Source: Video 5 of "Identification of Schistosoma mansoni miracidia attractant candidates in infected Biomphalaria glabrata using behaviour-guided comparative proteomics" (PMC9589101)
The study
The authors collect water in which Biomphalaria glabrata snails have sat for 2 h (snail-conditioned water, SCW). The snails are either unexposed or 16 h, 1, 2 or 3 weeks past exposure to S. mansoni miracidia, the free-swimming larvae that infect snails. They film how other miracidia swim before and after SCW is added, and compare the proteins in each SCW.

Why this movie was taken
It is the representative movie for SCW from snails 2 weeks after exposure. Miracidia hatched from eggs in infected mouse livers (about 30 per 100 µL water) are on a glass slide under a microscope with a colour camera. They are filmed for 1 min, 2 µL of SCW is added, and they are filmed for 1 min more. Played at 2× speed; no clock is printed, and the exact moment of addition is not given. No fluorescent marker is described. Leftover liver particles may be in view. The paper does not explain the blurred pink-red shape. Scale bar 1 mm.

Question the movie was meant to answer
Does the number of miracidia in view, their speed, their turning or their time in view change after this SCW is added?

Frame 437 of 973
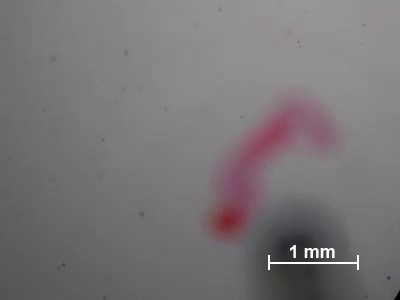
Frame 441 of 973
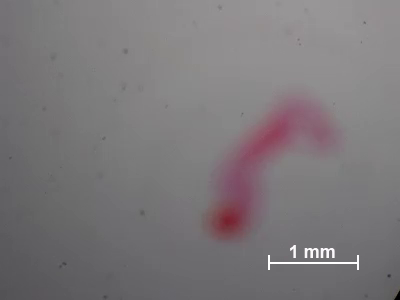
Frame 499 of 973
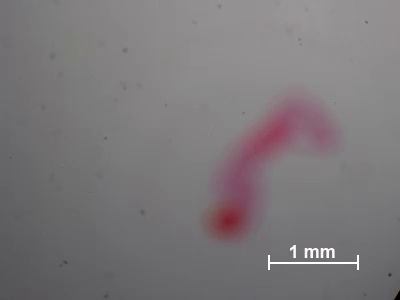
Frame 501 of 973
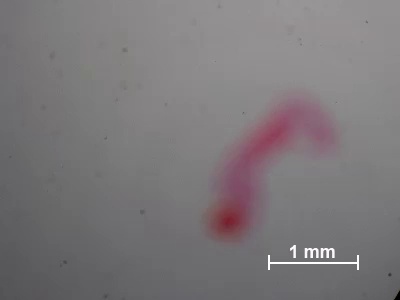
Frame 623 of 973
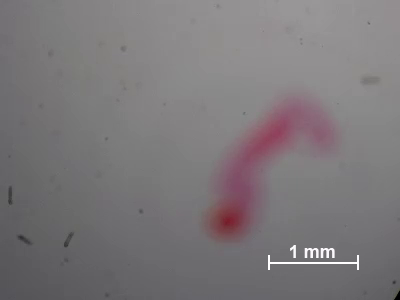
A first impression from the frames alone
No lasting crowd forms after two-week SCW, unlike the companion movie with unexposed-snail SCW. Frames: larvae occupy about 21% of views after addition against about 39% before, and none accumulates although the dose was delivered in this view. The notes record a lasting crowd in the unexposed-snail SCW movie and none in the plain-water movie. Inference: growing sporocysts may remove an attractant or add a masking or repelling substance. Earlier work with two-week SCW found more larvae and longer stays (PMC6744689), so this drop may be atypical or the effect may vary between snails or batches.

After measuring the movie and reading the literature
Two-week infected-snail water gathers no larval crowd
In the one movie available, water from snails infected two weeks earlier draws no lasting crowd of parasite larvae while water from uninfected snails does, which the paper already reports over nine repeats, and the apparent clash with earlier work comes from an infection age its authors later corrected from two weeks to three.

Free-swimming Schistosoma larvae slow, turn and gather around water in which their snail host has sat. The question is whether snails two weeks into infection still produce that effect.

The observation holds in the single two-week movie. The pipette enters the view at frames 419-439, so the dose was given there. Larvae appear in 39% of kept frames before and 21% after, whatever the threshold, and no group persists. Up to four larvae appear together in a burst near frames 617-645, which makes the first third after addition slightly busier than before, and then disperse. The same measurement finds the crowd where one is visible: with unexposed-snail water, occupancy goes from 62% to 100% and the mean from about 1 to 11-17. Three-week water gives a smaller sustained rise. The water, 16-hour and one-week movies (3 of 3) have no lasting crowd, although traffic does rise in the 16-hour movie (p about 0.02). The fall in the two-week movie is not evidence of avoidance: larvae cross in rare bursts, and shifting the record in time gives as large a change in a quarter of cases.

The mechanism is untested. No mixture of the two waters was made, so less attractant and masking cannot be separated. Less attractant is the simplest account and one the authors give. In nine replicates two-week water did not change larvae per minute relative to plain water and differed strongly from unexposed water. A small rise in turning, and attractant candidates still present in this water, speak against complete loss. No treatment reduced numbers or stay, so repulsion lacks support.

One weakness matters. The unexposed, three-week and plain-water data come from an earlier study in larger drops on dishes, while the others used slides. The movies differ in look along the same line, and baseline traffic is lower in the slide group. The authors report repeating plain and unexposed water on slides with similar results, in a table I could not see. Each water also came from a different snail batch.

The supposed contradiction disappears. The 2019 paper did say two weeks, but a correction of November 2022 changes this to three. Its assay details match those the source gives for its three-week data, so it is very probably the same experiment (inference).

The finding is real but is the paper's own result, stated in the abstract and plotted in Figure 1.

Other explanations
(1) Assay or batch difference, about 18% as the main cause. For: naive, 3W and water data come from an earlier study with 200 uL on petri dishes; 16h, 1W and 2W used 100 uL on slides. The six movies divide 3 and 3 the same way, dark debris-rich versus bright clean, and baseline traffic in Fig. 1H is about 30/min versus about 10-15/min. Against: the authors say they repeated water and naive SCW with the new parameters and found no difference for water and a slightly stronger naive effect on velocity and duration. Table S1 was not available to me, and they mention no 3W repeat.
(2) Masking or repelling substance, about 8%. For: occupancy falls from 39% to 21%. Against: p = 0.25, and no treatment lowered number or duration in the paper. Masking that only cancels attraction is untested.
(3) Atypical or failed drop, about 4%. Pipette in view; nine replicates agree.
(4) Contradiction by earlier two-week SCW: removed. PMC6744689's 'two weeks' was corrected to three in PMC9652980.
(5) Larvae hidden by the pink blur: unlikely; the blur covers a small part of the view and is there before and after.

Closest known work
PMC9589101 (source, opened): the same finding, nine replicates; nothing about the missing crowd is left as new.
PMC6744689 (opened): nearest other paper. Infected ('susceptible') SCW raised number and duration; text says 14 days/2 weeks. Its 25 snails, 200 uL petri dish and 5000 g match the source's description of ref. 24, so it is very probably ref. 24 (inference; the reference list was not in the text I could read).
PMC9652980 (opened): its correction, two weeks to three weeks, plus frame rate, velocity and tortuosity.
PMC9592064 (opened, passages): field S. mansoni showed no significant preference between patently infected and uninfected snails (p = 0.106); differs in snails, choice chambers and later stage.
PMC6358113 (not opened, abstract opening only): snail peptide that changes miracidial behaviour.
Left as new: only the note that the first reader's contradiction rests on a since-corrected date.

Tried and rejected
The first detector run returned no output and was rewritten. Nearest-neighbour tracks gave implausible speeds in debris-rich movies and broke up fast larvae in clean ones: in the main movie only 3 tracks before and 5 after, so speed, turning and duration were dropped. Unfiltered counts in Video 2 are inflated by moving debris (34 against 11-17). Repulsion from the occupancy fall: rejected as evidence (p = 0.25). 'Atypical drop': not needed after Fig. 1H and the correction. Possible mislabelling of 2-week data as 3-week in the source: the published correction states 3 weeks.

